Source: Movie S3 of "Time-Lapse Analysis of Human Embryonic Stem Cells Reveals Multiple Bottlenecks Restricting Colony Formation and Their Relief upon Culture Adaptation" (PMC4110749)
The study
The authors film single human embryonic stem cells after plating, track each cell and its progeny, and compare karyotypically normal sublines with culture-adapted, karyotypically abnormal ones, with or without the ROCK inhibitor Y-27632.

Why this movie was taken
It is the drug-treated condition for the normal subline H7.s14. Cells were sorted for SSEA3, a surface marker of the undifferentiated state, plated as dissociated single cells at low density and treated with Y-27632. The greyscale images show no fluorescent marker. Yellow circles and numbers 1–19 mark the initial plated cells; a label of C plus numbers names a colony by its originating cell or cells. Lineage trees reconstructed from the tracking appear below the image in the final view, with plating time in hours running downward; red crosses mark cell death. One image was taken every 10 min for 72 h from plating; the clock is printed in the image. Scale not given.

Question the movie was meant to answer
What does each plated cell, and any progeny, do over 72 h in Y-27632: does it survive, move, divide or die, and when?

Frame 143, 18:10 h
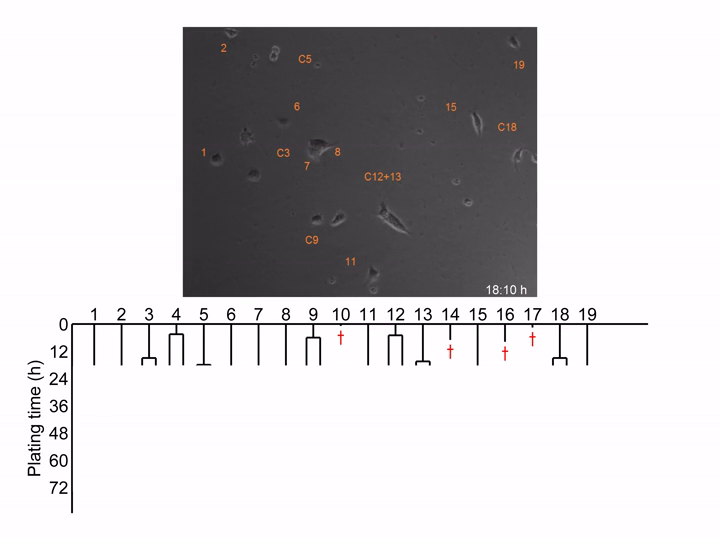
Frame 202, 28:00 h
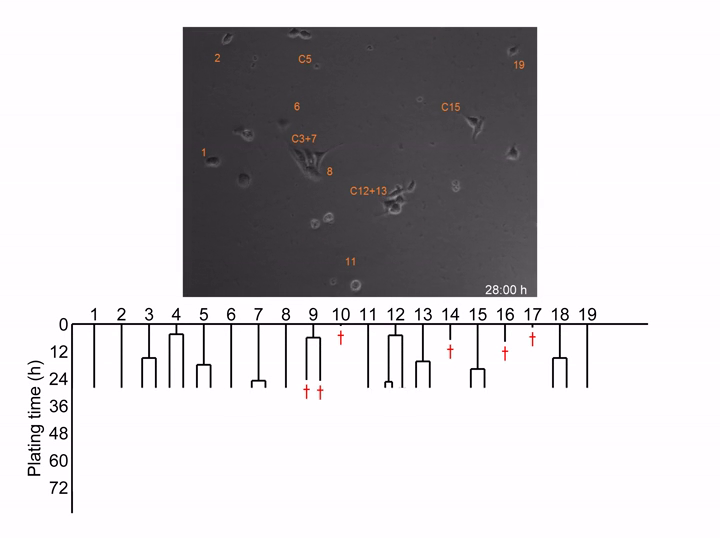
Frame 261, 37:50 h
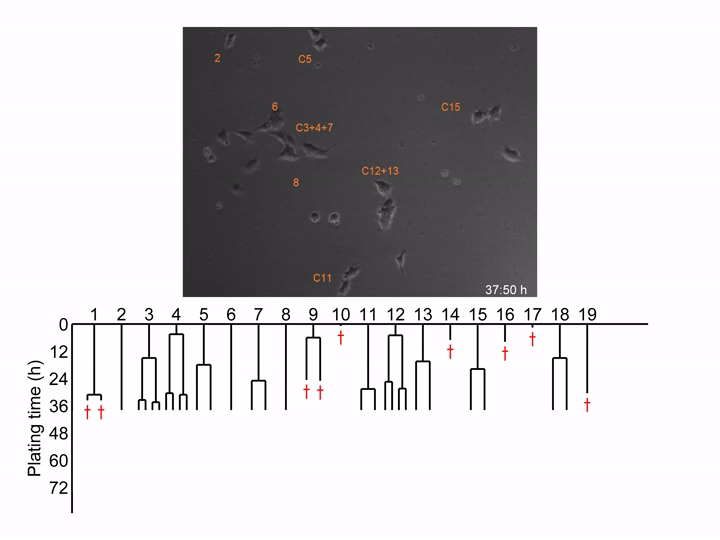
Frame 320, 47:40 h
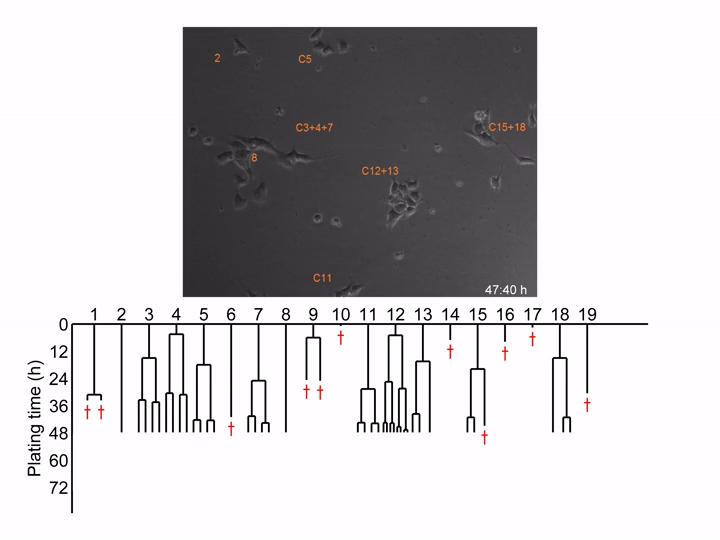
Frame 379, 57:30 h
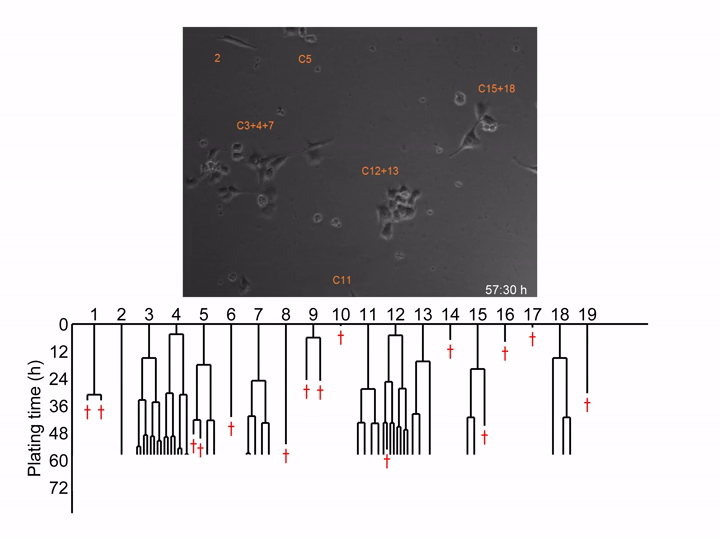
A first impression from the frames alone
Sisters split into one cycling cell and one that waits over 40 h, and the two slow cells divide at nearly the same time. Seen in the tree: lines 13 and 18 first divide at about 15-16.5 h. In each, one daughter divides again at about 40-44 h while its sister waits until about 59-60 h. Both new cells from 13's slow sister die almost at once, and one from 18's dies by 65:40. In line 15 the non-dividing sister dies near 45 h. In lines 3, 4, 5, 7, 11 and 12 both sisters divided. Inference: damage, ploidy or a checkpoint state may be unequally inherited at the first division after dissociation. ROCK inhibition can disturb cytokinesis, so a binucleate or tetraploid slow cell is one possibility. The shared release time across separate colonies may be chance.

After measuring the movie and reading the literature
Two slow sister cells; neither pairing fully filmed
In a film of human stem cells, two cells appear to wait over 40 hours before dividing while their sisters cycle normally, but one supposedly fast sister was out of the picture for 21 hours and the other pair sat in a mixed clump where ancestry cannot be confirmed.

The needed tests come first: no DNA, damage or nuclear marker exists here, and neither unequal pair can be watched whole. The cause is therefore untested.

Human embryonic stem cells plated singly in Y-27632 often survive to divide, so sisters can be compared. In this movie's tree 2 of 8 pairs are unequal: line 13 (23.2 against 42.4 h) and line 18 (26.3 against 44.9 h). The other six differ by 0.2-2.9 h. The first reader read the tree correctly.

The images support only part of it. Line 18 first divides into two separate cells. One leaves by the right edge by about 19.7 h and is unseen for about 21 h. When one cell enters by that edge at frame 281-282, the label returns and the tree draws the 'fast' division. No division is visible then, so its time is the time of return and the returning cell's identity is inferred. The slow sister is better founded: isolated and undivided for 28 h, then probably the large cell of a mixed clump that opens near 60 h. A line 15 mitosis is drawn there at the same time, so assignment is uncertain.

Line 13 lies in a mixed clump from 16 h. A round cell at frames 271-272 fits its fast division. A large cell rounds at 386-388 and fragments from 389. The tree calls this a division with two deaths; no clean daughters are resolved. Its descent is unproven, though even a swap with line 12 leaves a wait of at least 30 h. Its ring radius exceeds other rounds; line 18's slow round does not exceed line 15's second-division round, which speaks against a general ploidy reading.

Long waits also occur outside these sisters: all four line 11 granddaughters stay undivided for about 30 h. In other trees, unequal pairs number 1 of 5 in S4, 0 of 8 in S2 and 0 of 1 in S1: no demonstrable drug effect. The shared release near 59-60 h needs nothing beyond chance.

The paper prints this tree (Fig. S1B) without a sister-timing analysis in the passages read. Its plot of second-cycle times ends near 33 h for this condition, so these two intervals are absent, unexplained. One-arrested-one-cycling sisters and abortive divisions in human pluripotent cells are known. What remains is one well-seen delayed cell, one probable, and a caution about line 18's branch.

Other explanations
1. Unequal inheritance of damage or p21 at the first division, about 15%. For: one arrested and one cycling daughter in 9/64 mitoses of another cell type. Against or missing: no marker here; 0 of 2 pairs fully followed.
2. Cytokinesis failure under ROCK inhibition giving a binucleate or tetraploid slow cell, about 5%. For: large round cell in C12+13. Against: line 18 separates into two distinct cells (frames 126-152), so failure of that division did not make its slow cell; its round is no larger than line 15's; nuclei unresolved. A drug effect on sister timing is not shown: 3 of 13 pairs with drug against 0 of 9 without (Fisher one-sided p about 0.19, worked by hand from the trees; four movies, two cell sublines mixed).
3. Tracking error creates one or both pairs, about 15% as the sole explanation. For: clump from frame 133 in line 13; a 21 h gap in line 18, where the returning cell may be a stranger or may have divided earlier. Against: swapping leaves a wait of at least 30 h (line 13 clump); the in-field line 18 cell has a process to that edge from about frame 262.
4. A common trigger at 59 h, below 5%: no record found in the Methods passages read, and divisions elsewhere are spread.

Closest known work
Nearest: PMC5364389 (opened, passages): one daughter arrests while its sister cycles in 9/64 mitoses, linked to p21; same behaviour, different cells, with markers. PMC7355123 (opened, passages; overlapping authors): human pluripotent cells show many abortive divisions killing both daughters, reduced by nucleosides; same as line 13's end. PMC5833898 (opened, passages): mouse ESC sisters have closer interdivision times than non-sisters; same measurement, other species. PMC4110749 (opened): source, same tree. PMC6411485 and PMC10418648 (not opened, search abstracts only): mitotic errors common in human PSC. Left as new: only two hESC examples under Y-27632, neither fully followed.

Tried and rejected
In-field line 18 cell dividing at 41 h: it does not. Failed first cytokinesis in line 18: two cells separate. Drug effect on sister timing: 3 of 13 against 0 of 9 pairs, not significant. Enlargement as a sign of polyploidy: not supported for line 18 (about 5 px, same as line 15's second division), suggestive only for the line 13 clump. Measurement faults: first-appearance search gave frame 152 for line 13's first bar because its box overlapped line 15's, so the axis value was used; ring fits at line 13 frame 387 (jumped to a gap) and line 18 frame 392 (failed) were discarded.

